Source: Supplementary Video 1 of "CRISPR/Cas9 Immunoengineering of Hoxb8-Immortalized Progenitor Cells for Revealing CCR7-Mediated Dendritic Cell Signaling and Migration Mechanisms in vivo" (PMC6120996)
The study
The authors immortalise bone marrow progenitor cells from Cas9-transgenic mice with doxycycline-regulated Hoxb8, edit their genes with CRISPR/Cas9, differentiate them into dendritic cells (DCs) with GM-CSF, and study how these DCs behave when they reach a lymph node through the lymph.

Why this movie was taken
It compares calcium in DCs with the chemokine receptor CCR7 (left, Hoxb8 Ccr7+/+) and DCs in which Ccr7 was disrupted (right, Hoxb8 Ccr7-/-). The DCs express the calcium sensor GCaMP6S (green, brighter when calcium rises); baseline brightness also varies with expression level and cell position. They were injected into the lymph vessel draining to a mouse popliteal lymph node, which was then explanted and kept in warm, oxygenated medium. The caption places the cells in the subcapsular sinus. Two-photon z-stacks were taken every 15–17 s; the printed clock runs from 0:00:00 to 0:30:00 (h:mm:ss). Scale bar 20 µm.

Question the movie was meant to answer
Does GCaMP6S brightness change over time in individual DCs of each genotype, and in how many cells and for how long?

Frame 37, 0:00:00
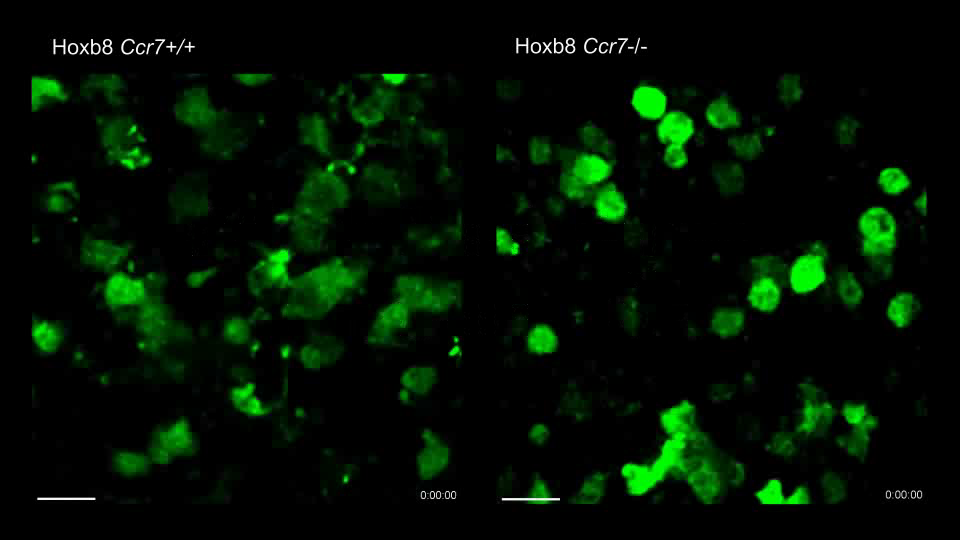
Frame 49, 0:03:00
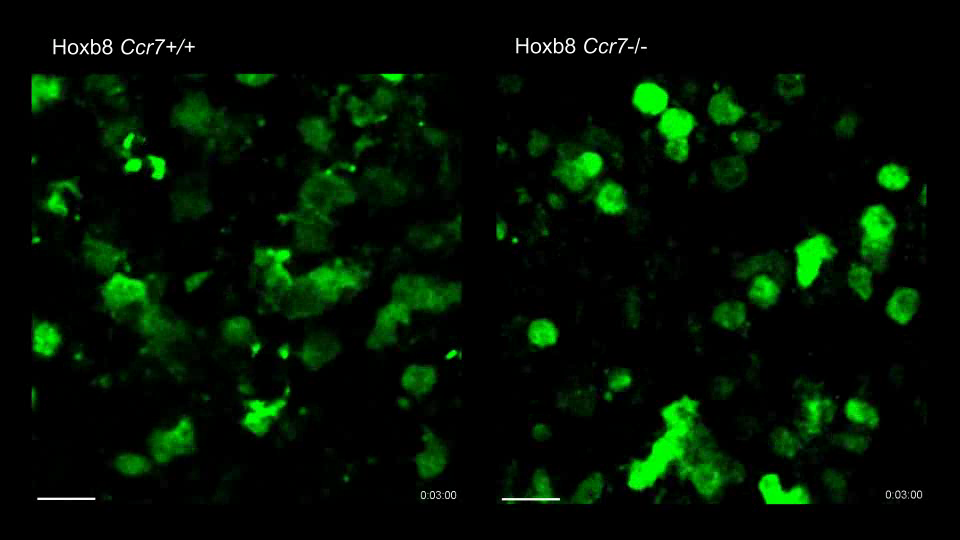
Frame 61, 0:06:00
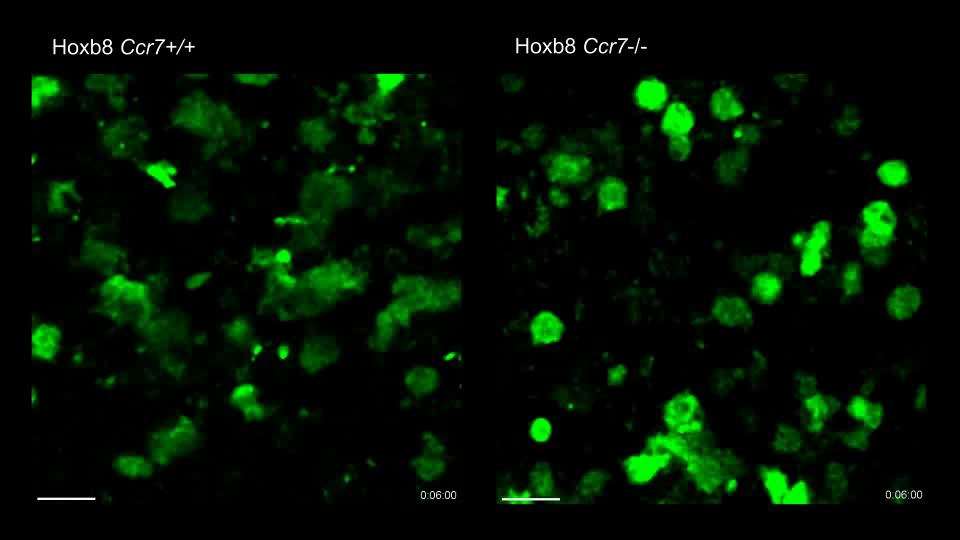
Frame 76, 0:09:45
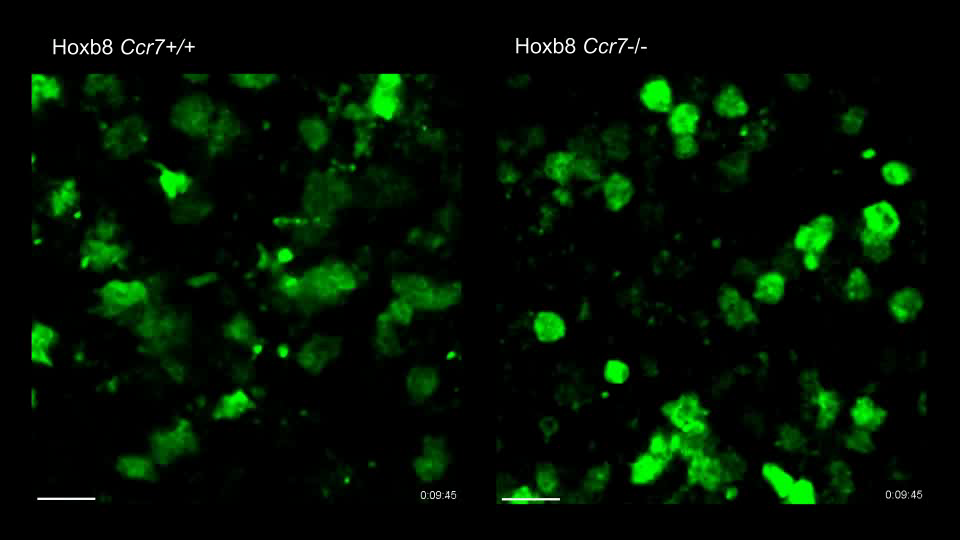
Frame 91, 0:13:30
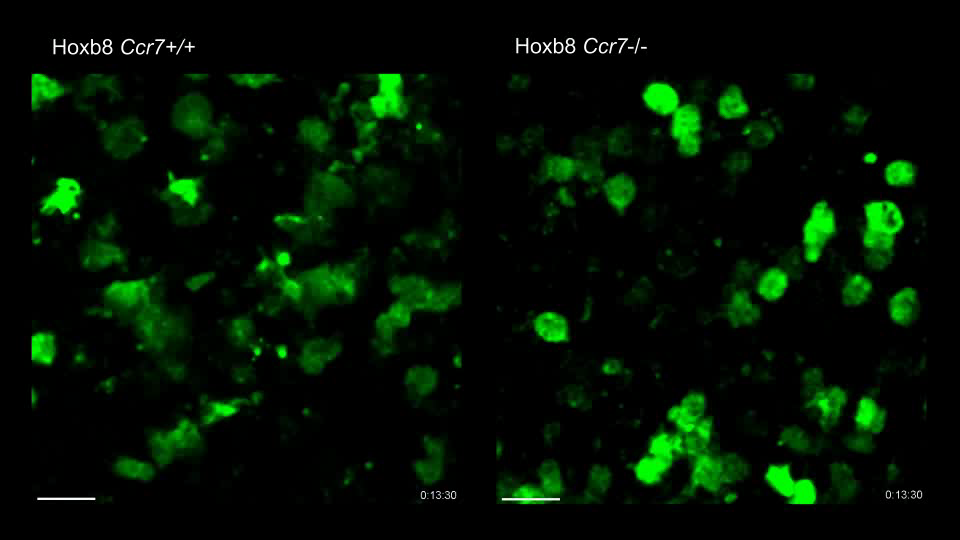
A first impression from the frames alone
Two nearby Ccr7-/- DCs show a similar sequence in turn: abrupt saturation, about five minutes' plateau, then collapse to a ring or remnant. In the frames, the first cell jumps to saturation at 3:15 and collapses by about 8:45. The second, roughly 30 µm away, saturates by 6:45, becomes two-lobed and collapses by 11:45. The similar plateau, the proximity and the onset about 3.5 minutes later are unexplained by CCR7 status alone. Inference: calcium overload followed by membrane rupture and sensor leakage, with the first cell possibly triggering the second through released danger signals. Established: ATP released from damaged cells can raise calcium in neighbours through P2 receptors.

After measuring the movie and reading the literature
Two immune cells flare for minutes, then collapse
In a mouse lymph node, two small neighbouring dendritic cells lacking CCR7 each became intensely bright for about five minutes and then dimmed within about half a minute to fading remnants, which may mean they were dying, but the film gives no sign that one death caused the other.

First, what could not be tested: no death dye, dTomato channel, z-planes or second movie exists here, so death and its cause are inferred. The proposed trigger was tested and failed.

Seen: 2 of 14 long bright runs in the Ccr7-deficient panel whose ending could be followed finish in a sustained collapse; 0 of 11 in the wild-type panel do. That is one field per genotype and too few to claim a genotype difference. Cell A jumps to display saturation within one 15 s interval at 3:15, holds for five minutes, falls by 8:45 to a faint remnant that later looks like a ring, and fades without recovery. Cell B, 25-33 um away depending on which scale bar is right, holds saturation from 6:30 to 11:15 and falls by 11:45 to two dim lobes and fragments. Neighbour and panel brightness are steady.

The reader's order is wrong. B flared first, at 2:30, 45 seconds before A, then dimmed and rose again from about 5:15; its plateau started before A collapsed. Release from A's rupture cannot have started it. Coupling by another signal rests on one pair, and 14% of all object pairs lie as close.

Best reading: two unrelated deaths, calcium overload followed by loss of soluble green protein. Several measurements weaken it. B's drop only restores its earlier dim level (56 against 47). A's immediate drop is modest (34 against 40 in the minute before its jump). No halo of leaked protein was found, the first radial profiles after A's collapse are not ring-shaped, and A's apparent enlargement may reflect clipping. Later irreversible fading is the stronger argument. Long brightness alone is not a sign of death, since most bright runs did not collapse.

The source paper's Fig. 11A arrows a single Ccr7-/- cell as showing a calcium change. By eye it matches cell A at 0:00, 3:30 and 9:00, when it has almost vanished. The text does not mention this fate. Methods exclude dying cells from quantification, so whether A was counted is unknown, and nothing here overturns the 39% versus 17% comparison.

The kind of event is known: dying zebrafish neutrophils lose GCaMP before taking up dye (PMC7372224), and pyroptotic macrophages swell before sudden rupture (PMC6294780). New here is only the setting and the duration in two cells. The authors' unshown dTomato tracks could decide it: loss of dTomato with green means rupture; retention means a calcium signal ended.

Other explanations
1) A triggers B by signals released at rupture: ~0.02. The timing test came out against it: B's first flare (2:30) precedes A's jump (3:15), and B's plateau (6:30) begins before A's collapse (8:15-8:45). A non-lytic signal during A's plateau, or B acting on A, is not excluded: together ~0.05. About 14% of all pairs among 59 detected KO objects lie within 95 px, so proximity is unremarkable; one pair cannot test clustering.
2) Physiological calcium signal that ends normally: ~0.17 for A, ~0.28 for B. For: B returns to its earlier dim level. Against: both then fade away. 
3) Leaving the imaged depth or sinus flow: ~0.08-0.1. Stacks span 90-100 um and remnants stay in place, but how the display was projected is not stated; B's sudden appearance at 2:30 could be arrival.
4) Two-photon photodamage as the cause of death: untested; most neighbours survive.
5) Engulfment and acidic quenching by an unlabelled sinus macrophage: untested.
Long brightness alone does not mean death: 12 of 14 ended KO runs and 11 of 11 WT runs did not show it.

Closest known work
Nearest opened paper: PMC7372224, zebrafish neutrophils with GCaMP6F. Same: dying leukocytes recognised by GCaMP loss (followed there by propidium iodide uptake), and sustained ATP/Cx43-dependent calcium alarms in clustering neutrophils. Different: dye-confirmed death, contact-dependent spread, cell type and tissue. 
PMC6120996 (source, opened): shows cell A as a calcium-changing cell; no death sequence, no cell B. 
PMC6294780 (opened): pyroptotic macrophages swell from ~13 min before sudden rupture; different: in vitro, defined inducer, dye. 
PMC8410835 (opened): GCaMP6s perforin events, median 30 s, 90% of targets survive; different: brief and reversible. 
PMC7681101 (opened): prolonged calcium influx (>30 s) in tumour cells ~40 min before caspase-3 activity. 
PMC11232372 (not opened; abstract): GCaMP-filled neurons and propidium iodide in acute slices. 
Left as new: only the setting (lymph-delivered DCs in an explanted node), the ~5 min duration in 2 cells, and the probable match of A to the figure's arrowed cell.

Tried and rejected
Rupture-triggered A-to-B sequence: rejected on timing. Bleaching, display rescaling and splicing: rejected. Genotype difference: 2/14 against 0/11 is too few, and the scan can miss losses in moving or merged cells. Left-edge KO object (frames 59-71): a moving, shape-changing cell at the border, not a matching death. Small upper-right body: flickers but persists. Leaked-protein halo at A's rupture: none seen in 20-34 px rings. Fixed-circle estimate of A's drop replaced by the drift-following one, which makes the immediate drop smaller. Literature: eight searches found no report of this sequence in lymph-borne DCs; a limited search.

